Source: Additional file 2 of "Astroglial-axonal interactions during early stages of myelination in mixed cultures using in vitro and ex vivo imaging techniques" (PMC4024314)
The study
The authors add GFP-labelled mouse neurosphere cells, which can become astrocytes or oligodendrocytes, to mixed spinal cord cultures or transplant them into mouse spinal cord, and film how the glial cells behave around axons and other cells.

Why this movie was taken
It is one of the culture recordings. Striatum-derived neurospheres carrying farnesylated GFP (fGFP, which binds the plasma membrane; lentiviral label) were added to dissociated embryonic spinal cord cultures from shiverer (dysmyelinated) mice, imaged after 21 days in vitro. The authors judged the labelled cells astrocyte-like by shape. Single greyscale panel; bright signal is taken to be fGFP. Time-lapse microscope, 40x air objective, 37°C. Stated imaging: 24 h, one image every 3 min; the file has only 82 frames, so the real interval between its frames and the period covered are unsure. No clock, scale bar or labels are visible in the frames provided.

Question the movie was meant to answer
How do the membrane and shape of the labelled cells behave over time, particularly where they lie near neurites?

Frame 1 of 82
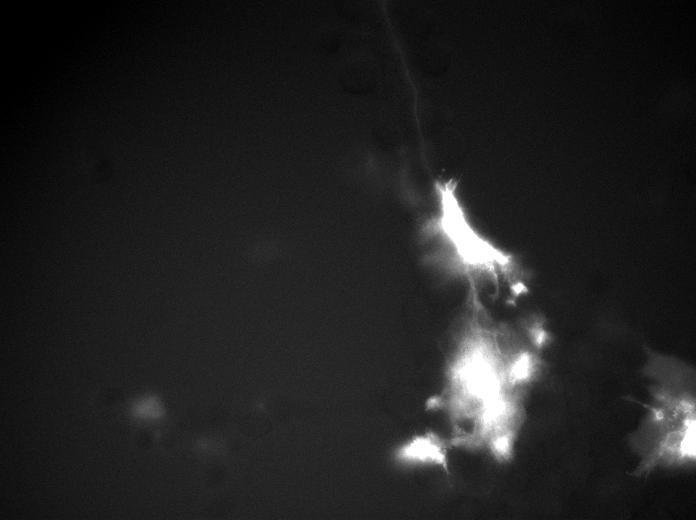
The system is a set of donor glial cells settling into a living spinal cord network, and the question is how their surfaces move against it. The neurons and host glia are unlabelled. Being shiverer, the host lacks functional myelin basic protein, so its own oligodendrocytes cannot build compact myelin. The striatal donor cells carry fGFP, whose farnesyl tail anchors it to membrane, so even slender processes and thin sheets can show up. In other work, astrocytes extend and retract such protrusions through actin turnover, sampling neighbouring cells and axons; only later frames can show whether these do.

At the start, the donor cells are already attached and polarised. One elongated cell bears short spikes at one tip, probably filopodia, and a long, faint process runs on from that end; it may belong to this cell or to another labelled cell. Unlabelled round cells, seen as faint shadows, line both sides of it, as if it follows a neurite bundle. From the cell's other end, fine strands, one curled, reach toward a cluster of labelled cells or cell bodies, whose haze suggests they are piled up out of focus. A very faint unlabelled strand, neurite-like but unidentified, runs from the cluster to a few outlying, out-of-focus labelled bodies. Another cell spreads a thin, dim lamella around a bright body, with a ring-like structure, possibly a vacuole or membrane ruffle, and a fine projection. These shapes fit the authors' astrocyte-like reading, but shape alone cannot prove identity.

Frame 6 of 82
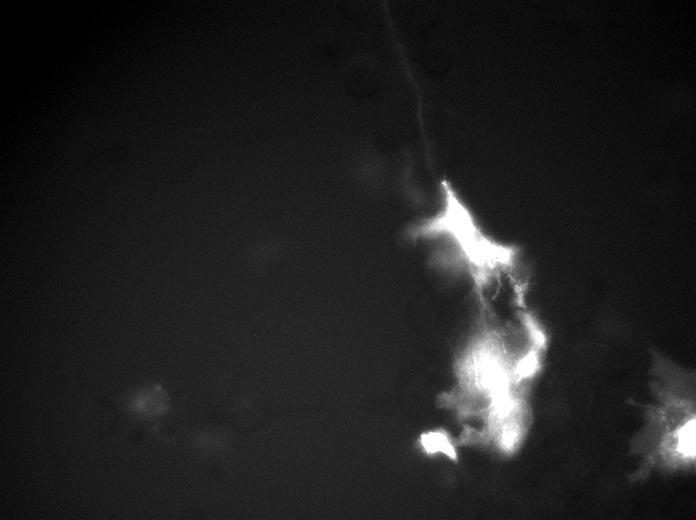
The donor cells keep their overall positions while rebuilding their edges, adding membrane at some sites and withdrawing it at others. The elongated cell gathers its spiky tip into a single point as a side process grows gradually from its flank, where only hazy membrane lay before. Actin probably drives this switch, with filopodia collapsing at one site and polymerisation pushing out at another, though a process rising into focus could add to the effect.

Between this cell and the cluster, compact fGFP patches give way to thin, branched strands, and patches along the cluster's margin join into a nearly continuous band. This suggests membrane is spreading between neighbours, but a gap remains and contact or fusion cannot be inferred. The small cell beside the cluster pulls in its outer edge and rounds up, consistent with contraction or detachment. The long, faint process holds its course throughout, so it is far more stable than these edges.

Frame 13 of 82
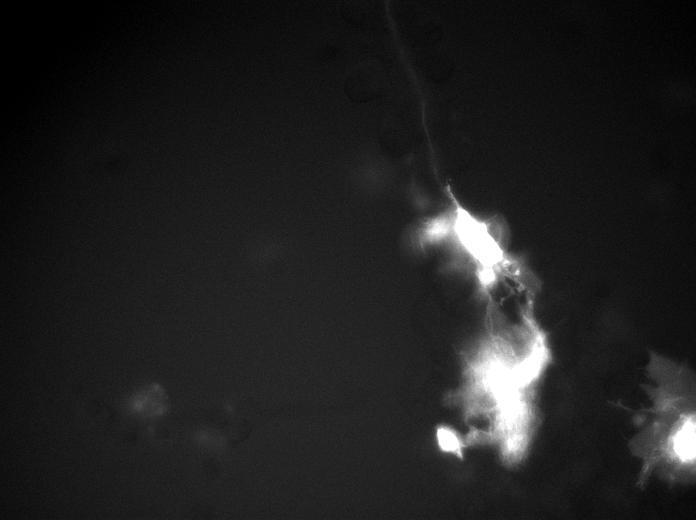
The elongated cell is contracting its body while thin membrane spreads from its edges. Its pointed front draws back into a compact rod, leaving a fine thread on the line of the long, faint process. That suggests the cell is anchored there, perhaps by a retraction fibre, and makes it likelier, though not certain, that the process is its own. The side process loses its firm link to the body and becomes a hazy patch, while a knob forms at the opposite end.

Faint fGFP veils appear first beside the strands, then along the cell's flank. They look like lamellae, probably driven by branched actin as myosin contracts the body; blebbing is an alternative for the rounded flank veil.

The band on the cluster's margin merges with the main mass, by membrane spreading or overlap in depth. The small cell shifts slightly toward the cluster, tapering to a tail. The flat neighbour gradually lengthens its fine projection, then stalls, consistent with probing its surroundings.

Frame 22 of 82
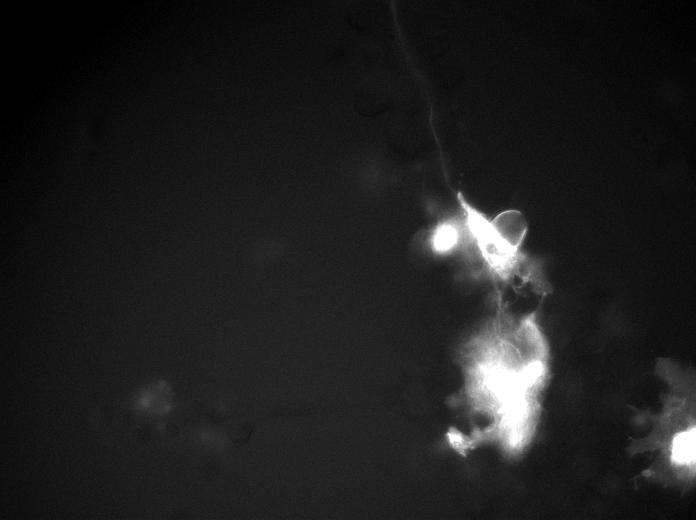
The elongated donor cell is now remodelling its surface more than moving by itself. Its front shifts slightly, but the unlabelled cells lining the long process shift by about the same amount and in the same direction, while a stationary fleck hardly moves, so the bundle is probably carrying the cell. Its flank veil first throws out brief, fine spikes, then gradually takes on a curved, fGFP-rich edge that ends as a sharply rimmed dome with a dim interior. This could be a lamella curling into a ruffle, probably actin-driven, or a large bleb or vacuole; its slow assembly from a spiky veil favours ruffling. A round dark area, perhaps a vacuole, also opens in the cell's rear. Its front thickens into a taper, still aligned with the long process, which supports attachment there.

The hazy patch beside it condenses into a compact, round body with no visible bridge, so the "side process" I described earlier may have been a separate cell, now rounding up.

The cluster's marginal band dims and broadens, keeping a thin tether toward the strands, as if membrane is redistributing. The small cell loses its rounded form and becomes irregular, consistent with partial respreading, while the flat neighbour largely withdraws its fine projection.

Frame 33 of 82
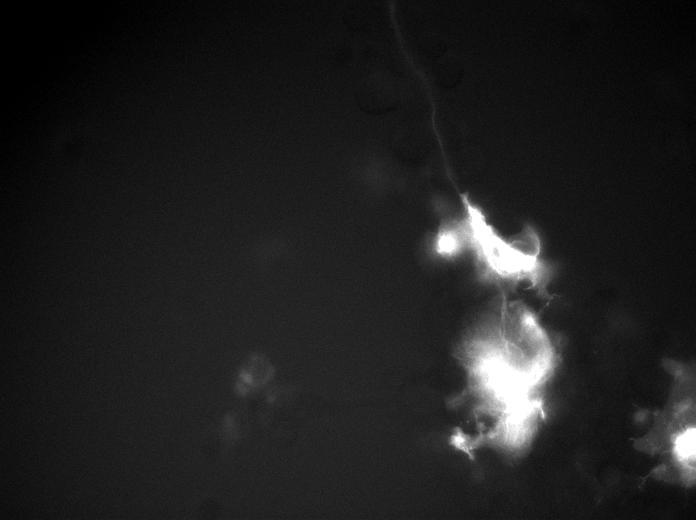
The elongated donor cell folds and opens its flank veil while its body bends. The dome first flattens and draws out to a pointed tip, then shortens through a lens shape into a small, closed ring. A fold then crosses the ring, its top becomes notched, and by the end a dim, open-topped sheet stands behind one brighter rim. A drawn-out tip and folding top fit a flexible sheet, perhaps actin-supported, better than a pressure-driven bleb. The ring resembles a macropinocytic cup, but no vesicle is seen entering the cell. Meanwhile the rear extends toward the veil's base, curving the body, and its dark, vacuole-like area shrinks. The front nearly holds its place on the line of the long process, so the cell is probably pivoting on an attachment there.

The strand to the cluster persists as the loops beside it thin out. Short spikes emerge from the cluster's flank, suggesting local protrusion or fibres left by retraction. The flat neighbour's lamella narrows.

The main out-of-focus body, at the outer end of the faint unlabelled strand, jumps toward the cluster by about its own width between two frames, then slows, covering more than two widths as the strand's visible span shortens. A fast start that dies away fits recoil of a stretched tether better than crawling, though tension is a guess; its companion moves only about a fifth as far. The veil flattens in the same frame as the jump, so a shared pull or a disturbance of the medium is possible.

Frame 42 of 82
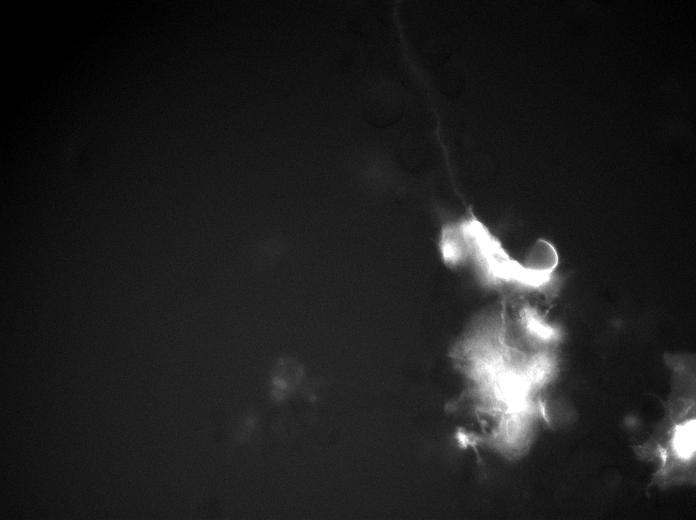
The elongated donor cell finishes dismantling its first veil and raises another at the same end. The open sheet first hooks over and narrows to a single thin horn, then fairly quickly reopens as a two-pronged cup that grows and becomes a sharply rimmed dome with a dim fGFP sheet inside. Folding and rebuilding at one spot suggests a lasting hotspot, perhaps of actin assembly. The rim resembles a circular ruffle, but no uptake is seen.

The cell's front and the unlabelled cells lining the long process shift together toward the cluster while a stationary fleck stays put. The attachment is therefore not fixed to the substrate; the bundle itself is moving, probably under tension. At the front, the rounded neighbour broadens until its signal meets the elongated cell's, by respreading or overlap in depth. The cluster's margin first blurs outward, then condenses into a compact patch separated from the main mass, probably a contracting cell or fold. Its flank spike curves and gains a faint veil, another possible lamella.

The main out-of-focus body creeps on toward the cluster, then slows almost to a stop. Its fainter companion covers only about half the distance, so the two are not simply drifting together.

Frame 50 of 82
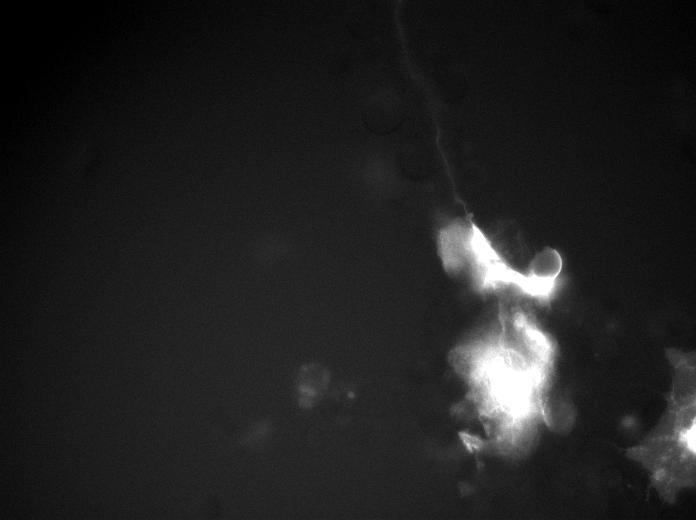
The donor glia are shifting from compact, contracted forms toward flatter ones, while the elongated cell keeps its ruffling hotspot active. Its dome first shrinks and folds, showing an inner rim, then reopens as a crescent and rounds into a smaller knob. Reshaping without loss of position fits continued actin turnover, though a vacuole or bleb remains possible.

The rounded neighbour loses its bright core as its fGFP evens out over a wider area, and the small cell opens into an angular sheet; both are consistent with respreading. The flat neighbour's body shifts away from the cluster while its lamella broadens and points toward it, probably forming new adhesions along that edge. The cluster's detached patch first swings in line with the margin, then rejoins the main mass, while the flank spike gives way to a dim, rounded veil.

The main out-of-focus body resumes travel toward the cluster, again about twice as far as its companion. The unlabelled strand linking it to the cluster shortens further, which fits a pull along that strand, although active migration along it is not excluded.

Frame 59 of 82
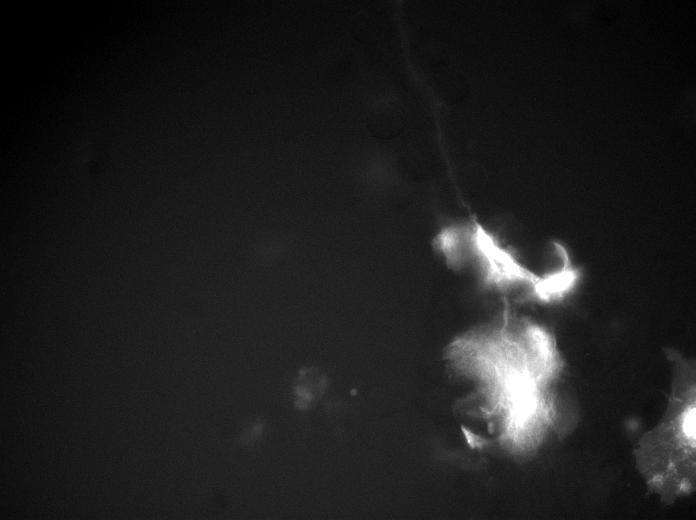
The elongated donor cell opens its ruffle again and shifts its mass toward that end. The rounded knob quickly loses its far side and becomes a slender, curved horn that then persists with only small changes. An open horn fits the edge of a folded sheet better than a sealed vacuole. Short spikes flicker at the rear tip while fGFP gathers there and the waist behind it thins, suggesting local contraction as the front stays on the long process's line. The rounded neighbour shrinks late, brightening at its outer edge.

The cluster smooths into a finely streaked fan, its flank veil blending into a broad skirt, consistent with membrane spreading. One clear strand still bridges the gap. The small cell draws in to a point.

The flat neighbour withdraws its pointed edge from the cluster as its body moves back that way, so the adhesions I proposed there, if they formed, did not hold. Bright branched lines, then spots, appear in its lamella, possibly folds or membrane vesicles. The out-of-focus bodies stall again.

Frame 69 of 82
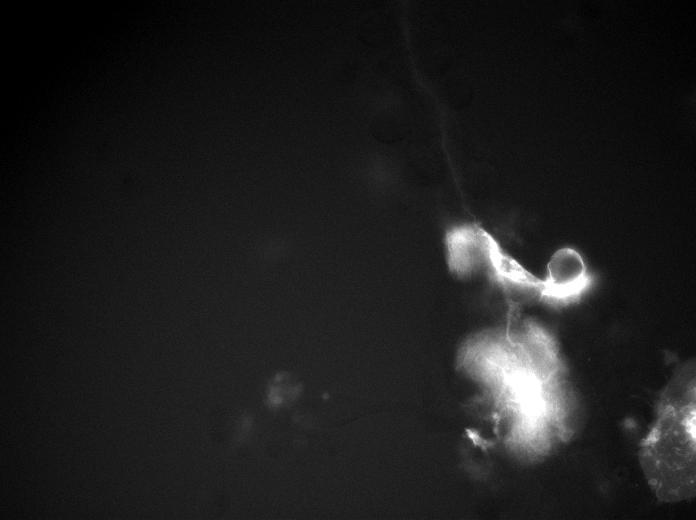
The elongated donor cell rebuilds its dome from the horn at the same hotspot. The horn first shortens as a faint, rounded veil appears beside it; fGFP fills this veil, then concentrates into a sharp, nearly closed rim around a dimmer centre. Its origin beside an open edge fits a sheet curling into a circular ruffle, but the smooth, round outline keeps a bleb or swelling vacuole possible. Meanwhile a dark, probably vacuole-like space becomes clearer in the cell's middle, and the rounded neighbour brightens into a blockier, compact form, consistent with contraction.

The strand toward the cluster persists and forks at its upper end, so even this stable link is being remodelled. The small cell's outline becomes irregular. The flat neighbour withdraws its pointed extension, leaving a faint patch at the former tip, perhaps membrane left on an adhesion, while bright streaks gather along its edge. Small fGFP rings appear in its lamella and one near the margin persists, as expected of large vesicles seen in section.

The main out-of-focus body moves back from the cluster before stalling; a small speck beside it travels nearly as far, the dimmer companion much less. The unlabelled strand between them and the cluster lengthens and stays continuous, so the earlier approach was partly reversible, as a slackening tether would allow.

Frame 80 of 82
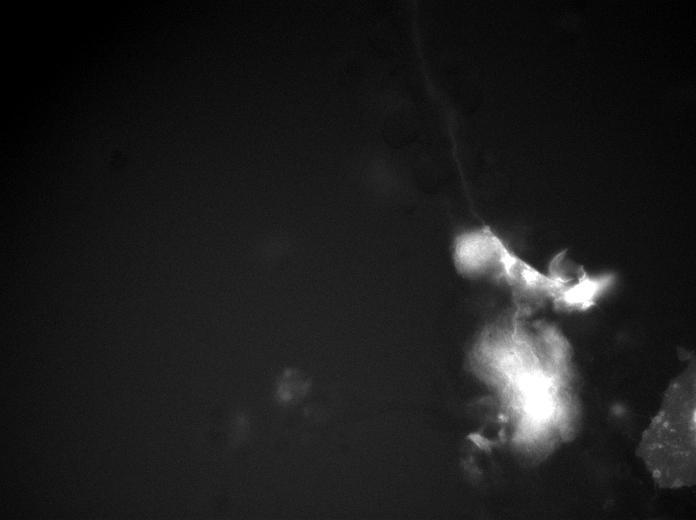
The elongated donor cell repeatedly opens and reseals its ruffle, then loses most of it very quickly, while pushing membrane out of the same end. The dome's inner side fades and returns, fades again to leave a single horn, and returns once more; a gap then opens at the top and closes. From this resealed dome the cell drops, within one frame interval, to a torn-looking remnant with two unequal prongs. Rebuilding after such openings favours a curling, actin-supported sheet over a sealed bleb or vacuole, although part of the rim leaving focus could mimic a gap.

Meanwhile the rear tapers steadily outward into a point, probably a new protrusion. The vacuole-like space in the cell's middle disappears about midway and bright patches take its place; closure or a shift in depth would both fit. The rounded neighbour becomes rounder and more evenly labelled.

The flat neighbour briefly shows short edge spikes, then smooths its margin, while its bright body shifts away from the cluster. The small rings in its lamella persist: one stays near the margin throughout and others gather at the edge where the bright streaks were, as if membrane from those folds has been taken in as vesicles, though uptake is not seen directly. The strand and long process persist. The main out-of-focus body creeps slightly back toward the cluster.

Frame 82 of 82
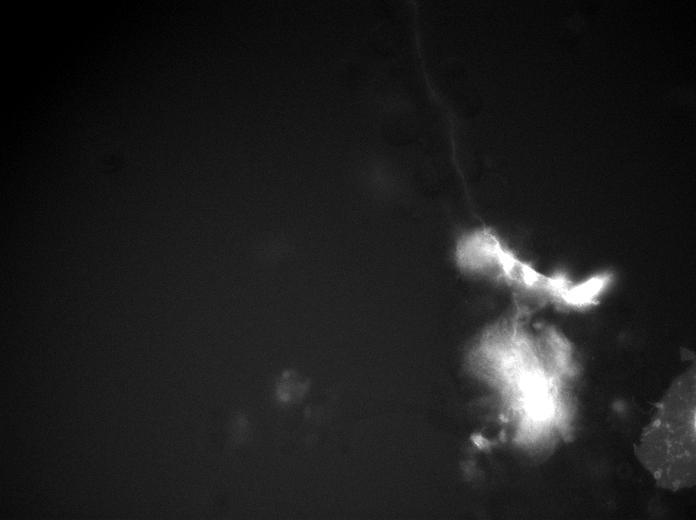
The elongated donor cell finishes dismantling its ruffle, very quickly. The two-pronged remnant becomes one thin horn with a fine thread running past its tip, and by the next frame only a low, fGFP-bright bump is left on the flank. The thread could be a filopodium or a retraction fibre. Such a brief loss fits a sheet folding back as its actin support comes apart, though tilting out of focus is possible. Because earlier collapses here were followed by rebuilding, this need not be the hotspot's end. The rear point stops lengthening and its base smooths into a thick, curved band, perhaps as the withdrawn membrane is absorbed.

The small cell draws its signal into a compact spot, consistent with contraction, while the flat neighbour puts out short spikes on the side facing the cluster. The strand and long process persist to the end, so these cells combine lasting links with restless edges; with neurites unlabelled, axonal contact remains unproven.

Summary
FGFP-labelled donor glia, attached within a living spinal cord culture, keep a few lasting links while continually rebuilding their surfaces. The elongated cell contracts by frame 13, then raises a curved membrane dome on its flank by frame 22. The dome opens by frame 33 and shrinks to a thin horn at frame 37, returns by frame 42, opens into a lasting horn from frame 51, rebuilds by frame 69, reseals several times and is lost at frames 80–82. Actin turnover probably drives this cycle, with contraction and attachment shaping the body, but none was labelled. The cell ends longer, with a pointed rear, its front still in line with the long process. A neighbour rounds up by frame 22, then broadens against it. The clustered cells smooth into a streaked fan, and the flat cell repeatedly extends and withdraws its lamella. Outlying bodies on an unlabelled strand jump toward the cluster at frame 23, slow, and partly return after frame 60. At 3 min per frame the movie covers about 4 h; if the frames span 24 h, they are about 18 min apart. Absolute rates are therefore unknown.

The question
The movie answers this partly. It shows clearly that membrane and shape are dynamic: domes form, open and re-form on the elongated cell (frames 22, 42, 69, 82), neighbours round up and spread, and the flat cell remodels its lamella. It also shows that a long, thin process and a strand toward the cluster last throughout, although the strand changes form. How the cells behave where they lie near neurites stays open, because no neurite is labelled. The best candidates are faint: the long process, lined by unlabelled cells as a neurite bundle might be, and the unlabelled strand reaching the outlying bodies. The elongated cell's front and the unlabelled cells along the process shift together, several times farther than a stationary fleck, so a moving bundle probably carries the cell; this is not good evidence of migration. Astrocyte identity rests on shape.

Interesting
First, the dome returns at the same end of the elongated cell (frames 22, 42, 69). I am confident of the recurrence but unsure of its nature. Neither textbook structure fits well: classic circular ruffles form once and vanish within 5–30 min (PMC11507850), and typical blebs retract in 1–2 min (PMC4632591), whereas the first veil lasts over 20 frames, about an hour even at 3 min per frame. In related cultures of shiverer cells with farnesylated-GFP donors, three membrane "bubbles" arose from one starting point along a neurite in under 3 h, and similar bubbles in fixed cells contained myelin basic protein (PMC3267745), so this behaviour does not identify an astrocyte. An actin reporter, fluorescent dextran, z-stacks, Arp2/3 or myosin inhibitors, and staining the filmed cell for astrocyte and oligodendrocyte markers would test this.

Second, tension may run through the bundles. The outlying body moves about its own width in one frame interval and then slows, as its strand shortens, which resembles recoil; a disturbance of the medium is possible because the dome also flattens in that frame. The elongated cell lengthens between frames 22 and 82, by roughly 20–60% depending on where its edge is drawn, mostly at the rear, while its front moves with the bundle. The movements are clear; tension is a guess. Laser-cutting the strand or process, with axons and adhesions labelled, should reveal recoil.

Third, bright spots and small rings develop in the flat cell's lamella and some rings persist (frames 69–82). Similar rings occur in flat fGFP cells in the study's other culture recording, so they need not mean damage. They could be endocytic vesicles or folds; I am confident they appear, but not what they are. Endosome markers, a membrane dye pulse and a viability dye could separate these.

